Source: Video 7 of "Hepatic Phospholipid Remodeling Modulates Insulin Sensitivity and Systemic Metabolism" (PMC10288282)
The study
The authors ask whether the phospholipid make-up of liver cell membranes affects insulin signalling. They use mice lacking, in the liver, Lpcat3, an enzyme that puts polyunsaturated fatty acids into phosphatidylcholine.

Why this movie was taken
It is one of a set comparing control and knockout hepatocytes, with or without added liposomes. Here, primary hepatocytes from chow-fed liver Lpcat3-knockout mice were given liposomes containing DPPC (a saturated phosphatidylcholine, 16:0/16:0; 100 µM, 15 min), then insulin labelled with the dye Cy3 (5 nM), and imaged at once. Magenta is taken to be Cy3-insulin. TIRF microscopy (100× objective) shows only fluorescence at the cell surface in contact with the coverslip; individual labelled molecules appear as diffraction-limited spots. Single panel; the printed clock runs from 0 to 199 s. The scale bar length is not given.

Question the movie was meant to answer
How does the labelled insulin signal at the cell surface behave over time in these cells?

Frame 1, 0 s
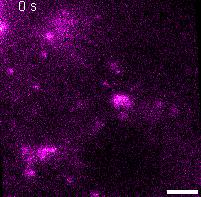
Hepatocytes see more insulin than almost any other cell. Insulin binds its receptor, a dimeric tyrosine kinase in the plasma membrane, and the occupied receptor signals to Akt while also being gathered into endocytic sites, internalised and sorted, which is also how the liver clears the hormone. The surrounding lipids can influence how receptors move and cluster. Lpcat3 normally supplies phosphatidylcholine with polyunsaturated chains; these cells should lack it, and the DPPC liposomes offer still more saturated phosphatidylcholine. The experiment asks how long Cy3-insulin stays, gathers or disappears at the basal membrane, the only part TIRF sees.

At the start of imaging, Cy3-insulin already appears at this surface, and unevenly. A few small, isolated spots may be single complexes or small groups of insulin-bound receptors. Several patches are much broader and brighter than such spots, so they probably hold many labelled molecules, in receptor clusters or in endosomes just beneath the membrane; insulin stuck to liposomes or glass, or autofluorescence, could look similar. A diffuse haze near some spots may be unresolved bound insulin or free hormone under the cell, while the darkest area may be membrane with little insulin or poor contact with the glass. One frame cannot show whether any of this is mobile or being internalised.

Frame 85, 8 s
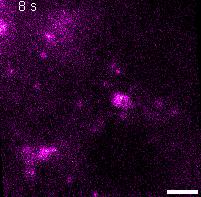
The labelled insulin is being held in place at the basal surface rather than spreading through the membrane. For these 8 seconds the broad patches keep their positions and general outlines, and the small spots can be found again at the same sites. Freely diffusing receptors would usually wander or blur over several seconds, so these complexes are probably confined, perhaps in clusters, at endocytic sites or by the cortical cytoskeleton. Insulin stuck to glass or to settled liposomes would also stay still, so immobility alone does not prove receptor binding.

The diffuse label is already being lost: total signal falls by roughly a fifth in 8 seconds, in the haze and in regions without any spots alike. A loss that covers the whole field fits bleaching of sparse label or autofluorescence better than uptake at particular sites. Individual spots vary from moment to moment, but the one that looks weak now was bright seconds earlier, so this is not departure. No clear internalisation or new cluster appears; clathrin-mediated uptake typically takes tens of seconds in other cells, so this is a short window in which to see it.

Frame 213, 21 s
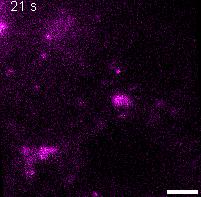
The clustered insulin stays at the basal membrane while the diffuse signal around it declines fast. The broad patches keep their places and much of their brightness, and the small spots are still at their original sites after 21 seconds, so confinement now covers a longer window. The haze has lost about a third of its starting signal and the sparsely labelled membrane nearly half. If scattered receptors were being gathered into the clusters, the patches should gain signal, yet none clearly brightens; the densest are near the display limit at first, which would hide both gain and early loss. Bleaching of sparse bound insulin or of cell autofluorescence is therefore a simpler explanation, though dissociation or uptake could contribute.

One small spot beside the compact patch is an exception: it stands out about 40% more from its surroundings than at the start. It may have gained a little insulin or moved closer to the glass, but its total brightness barely changes, so recruitment is only a guess. No other spot clearly leaves its site, so internalisation is not evident. Persistence fits slow uptake, but also insulin stuck to glass or liposomes, and this cell alone cannot credit it to the altered lipids.

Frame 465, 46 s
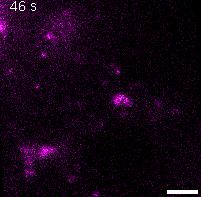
The insulin-bearing sites remain anchored while the cell's total signal keeps slowly falling, now to less than half of its start. The isolated site below the haze loses about half of its contrast in the first 30 seconds and then levels off. It looks nearly absent in some single moments around 29 to 33 seconds, but over a few seconds its signal is steady, so those are noise from few photons rather than a departure and return. An internalised complex would have left a lasting gap. Other weak sites fade smoothly, without an abrupt loss.

The broad patches hold their positions, but the branched one has dimmed modestly and the haze is weaker still. Loss therefore now reaches a clustered pool as well, and gradual dimming in place fits bleaching, with slow dissociation or piecemeal uptake still possible. The compact patch now separates into a larger lobe and a smaller outer lobe, so it probably holds more than one cluster. No abrupt, lasting loss is evident yet, but 46 seconds is not long for endocytosis: in one study of cultured cells, clathrin coats lasted about 80 to 108 seconds on average (PMC5789089). Slow removal is therefore only a possibility at this point.

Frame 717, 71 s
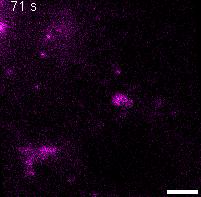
The insulin-bearing sites remain fixed at the basal membrane through 71 seconds, with slow loss of signal and no clear uptake event. The isolated spot beside the compact patch dims sharply for well under a second at 59 seconds and is fully back in the next moment. That is much too fast for uptake and replacement, so dye blinking or noise explains it. The same spot has nevertheless begun a real, slower decline, losing about a third of its contrast since 46 seconds, which could be bleaching, dissociation or partial uptake. The small spots near the haze keep their sites.

The branched patch keeps its layout, but its brightest arm is now less intense, and the weakest spots around both patches are fading toward background. Losing label without moving or shrinking abruptly fits bleaching, perhaps with some insulin dissociating or entering the cell a few molecules at a time. The compact patch's two lobes show up whenever several seconds are considered together, although the notch between them is lost in single noisy moments, so substructure is likely. Stable anchoring is the firmer finding; whether saturated phosphatidylcholine causes it remains untested here.

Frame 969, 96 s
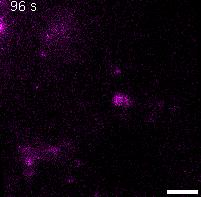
The branched patch abruptly loses one whole cluster, the clearest candidate so far for insulin leaving this surface. Its brightest arm, stable in position until then, collapses at about 74 seconds: within one to three seconds it loses some 80% of its contrast, and it stays dark through 96. The adjoining corner, the stem and the compact patch barely change at that moment, so neither bleaching nor a focus shift of the whole field explains it. The arm was several times brighter than the faintest lasting spots, so one dye going dark is not enough either. A cluster or endosome may have been carried deeper than TIRF reaches, or a patch of membrane may have pulled off the glass; rapid dissociation is also possible. Nearby membrane gains almost no signal, so sideways transfer is unlikely.

A second loss follows: a small spot to the side of the haze, away from the compact patch, drops to background between about 90 and 95 seconds and does not return. It was faint by then, so uptake or bleaching of its last few dyes would fit. In the opposite direction, a point in the stem brightens by nearly half between 92 and 96 seconds, perhaps by moving closer to the glass. Elsewhere the label stays anchored and dims slowly.

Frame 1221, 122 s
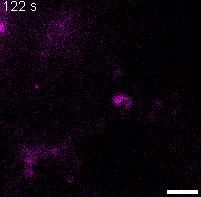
The basal membrane's remaining insulin stays anchored two minutes in, and the sites that went dark stay dark. The branched patch's lost arm has not recovered by 122 seconds, nor has the side spot that faded by 95, so both were lasting losses rather than flicker. Their permanence keeps uptake possible, though detachment from the glass or, for the faint spot, bleaching would look the same. The stem's brief gain peaks near 98 seconds and mostly subsides within several seconds, as expected if a small structure moved nearer the glass and back, or bound insulin only briefly.

The isolated spot beside the compact patch loses about half of its contrast between 96 and 109 seconds, then holds as a faint, broader remnant. This takes about ten seconds rather than one or two, so bleaching, dissociation or partial uptake could each explain it. The spot just below the haze declines gradually, and the fainter site farther below keeps a nearly steady signal apart from single-moment noise. The compact patch's main lobe drops slightly around 103 seconds and otherwise dims slowly. Because some sites lose signal while the stem, the foot of the branched patch and the haze hardly do, a focus change of the whole field is unlikely.

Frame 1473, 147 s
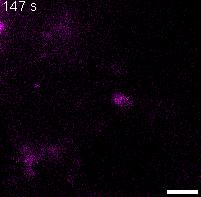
The basal membrane loses another insulin site abruptly: the bright spot at the edge of the haze. After holding a steady signal since about 100 seconds, it drops by more than half at about 134 seconds, within a few seconds, and is still only a faint trace at 147. Single noisy moments can make it seem weak at 122 seconds and bright at 126 and 130, but its averaged signal before the drop is level, so this is the end of a long-lived site rather than the visit of a brief one. Neighbouring haze falls only slightly at that time and the spot just below continues its gradual decline, so the loss is local. An endocytic vesicle leaving the surface would look like this. By then, however, the spot was about as dim as the faintest lasting sites, so bleaching or dissociation of the last few labelled molecules is equally possible.

The isolated site below the haze remains, and is if anything a little stronger near 147 seconds, supporting long-lived retention there. The weak spots flanking the compact patch sink close to background, probably through bleaching or loss of a few molecules. The compact patch keeps both lobes, and the branched patch keeps its remaining layout, so bulk internalisation is still not evident.

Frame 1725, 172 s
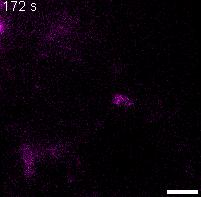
The basal membrane still holds its main insulin pools in place, with no further abrupt loss between 147 and 172 seconds. The site at the edge of the haze stays a faint trace, so its loss was lasting. The isolated site below the haze looks sharp in some moments, such as 168 seconds, and nearly absent in others, such as 172, yet its signal over a few seconds is almost level. With so few molecules, photon noise and perhaps Cy3 blinking are enough to explain this, and neither uptake nor rebinding is needed. That it scarcely fades while the membrane around it does could mean insulin is being replaced there, or that it is a photostable contaminant.

The compact patch keeps both lobes at 172 seconds. The branched patch is losing its side arm gradually: the arm's outer end has about half the contrast it had at 125 seconds, while the main stem still stands out as strongly as before. Such uneven loss means the clusters do not all fade alike, though a slow fall without a step cannot separate bleaching from piecemeal removal. Nearly three minutes of retention at these pools suggests slow removal if the insulin is receptor-bound, while insulin stuck to glass or liposomes would also persist.

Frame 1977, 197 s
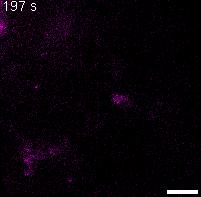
The basal membrane nears the end of the recording with its main insulin pools still anchored where they began, although the haze is down to about a fifth of its starting signal. The compact patch's main lobe keeps roughly half of the contrast it had around 50 seconds, and the branched patch's stem is hardly changed relative to its surroundings. The isolated site below the haze stays visible at a nearly constant level, and the spot below the branched patch is weak but steady. Their apparent dips in single moments are noise of few photons, not uptake and return. The spot just below the haze keeps fading gradually.

None of the three sites that were lost quickly has come back: the branched patch's arm at about 74 seconds, the side spot by 95 and the spot at the edge of the haze at about 134. The balance in this cell is therefore long retention at most bright sites, slow dimming over the whole field, and only a few sudden local losses that could be uptake. If the insulin is receptor-bound, its removal here is slow; this cell alone cannot attribute that to saturated phosphatidylcholine, and adhesion to glass or liposomes remains an alternative.

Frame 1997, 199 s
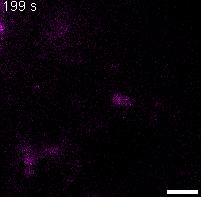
The basal membrane keeps its remaining insulin pools in place through these last two seconds, and the short interval shows how unsteady the small sites look from moment to moment. The isolated site below the haze dims, recovers, weakens and returns at the same place, all within about two seconds. Repeated uptake and replacement by new insulin would be unlikely at that pace with only 5 nM hormone present, so the low photon count from a few molecules, perhaps with some Cy3 blinking, is the better explanation. The spot below the branched patch and the compact patch's outer lobe vary in the same way without leaving.

This sets the standard for judging departures: one weak moment means little, and only a drop that lasts many seconds counts. The branched patch's arm, the side spot and the spot at the edge of the haze meet that standard and are still missing, so they remain the candidates for insulin removal. What otherwise persists is anchored label with gradual dimming. No internalisation is proven, because leaving the TIRF zone, dissociation and bleaching of a few dyes all end in darkness.

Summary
Insulin binds its receptor in the hepatocyte plasma membrane; the complex signals and can then be internalised. TIRF follows only label near the basal surface. At 0 s, Cy3-insulin already occupies broad patches, small spots and a diffuse haze. Diffuse signal falls fastest at first and more slowly later, with the haze ending near a fifth of its start. Most sites dim in place without moving. Three end quickly and do not return: the branched patch's bright arm at about 74 s, within one to three seconds; a small spot to the side of the haze between 90 and 95 s; and the spot at the haze's edge at about 134 s. The arm held much label and its neighbours did not change, so a cluster leaving the TIRF zone is the best, unproven, reading; the two dim spots could also have bleached. The compact patch, with two lobes, and the branched patch's stem stay anchored throughout. Fades of small sites lasting a moment are noise or blinking.

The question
The movie answers this partly. Labelled signal at the basal surface declines gradually while its main pools stay in place, with few sudden local losses: compare 71 with 76 s, 88 with 97 s and 130 with 140 s. Bleaching, dissociation and internalisation cannot be fully separated, and receptor binding is not independently shown. The companion movies help. Judged the same way, 3 of 24 initial sites lose at least half of their contrast within about ten seconds here. By the paper's labels the figures are 18 of 30 in knockout cells without liposomes, 31 of 36 in knockout cells given PAPC, 7 of 26 in untreated control cells, 9 of 38 in control cells given DPPC and 5 of 59 in control cells given PAPC. Fast losses are thus much rarer here than in the other knockout cells, as expected if DPPC slows insulin removal from their surface. With one movie per condition, differing brightness and the file identity not fully certain, this is a suggestion and not a test.

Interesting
1. The branched patch loses its whole inner arm at about 74 s, with no matching gain nearby. The stem's brief brightening comes some 20 seconds later, so direct transfer of label is unlikely. Confidence is high for the sudden loss and low for uptake as its cause, since local detachment from the glass would look alike. Imaging with clathrin and early-endosome markers, a membrane dye and several TIRF depths would separate these.

2. The isolated site below the haze halves its contrast in 30 s, then hardly fades for nearly three minutes while its surroundings lose most of their signal. Insulin may be exchanging at a retained receptor, or the site may be a photostable contaminant. Confidence is moderate for the steadiness and low for the cause. Adding a second-colour insulin or washing out the first would test exchange.

3. Several sites outlast the usual life of insulin-receptor clusters: in cultured hepatocyte-like cells, about 85% lasted under 100 s, averaging 6 to 12 s (PMC9727033). The compact patch could be a long-lived cluster or vesicle group, but its higher starting brightness alone would keep it visible longer, and insulin on settled liposomes could look the same. Confidence in retention is low to moderate. Labelled liposomes, unlabelled-insulin competition, fixed-cell bleaching curves and an acid wash would separate these.

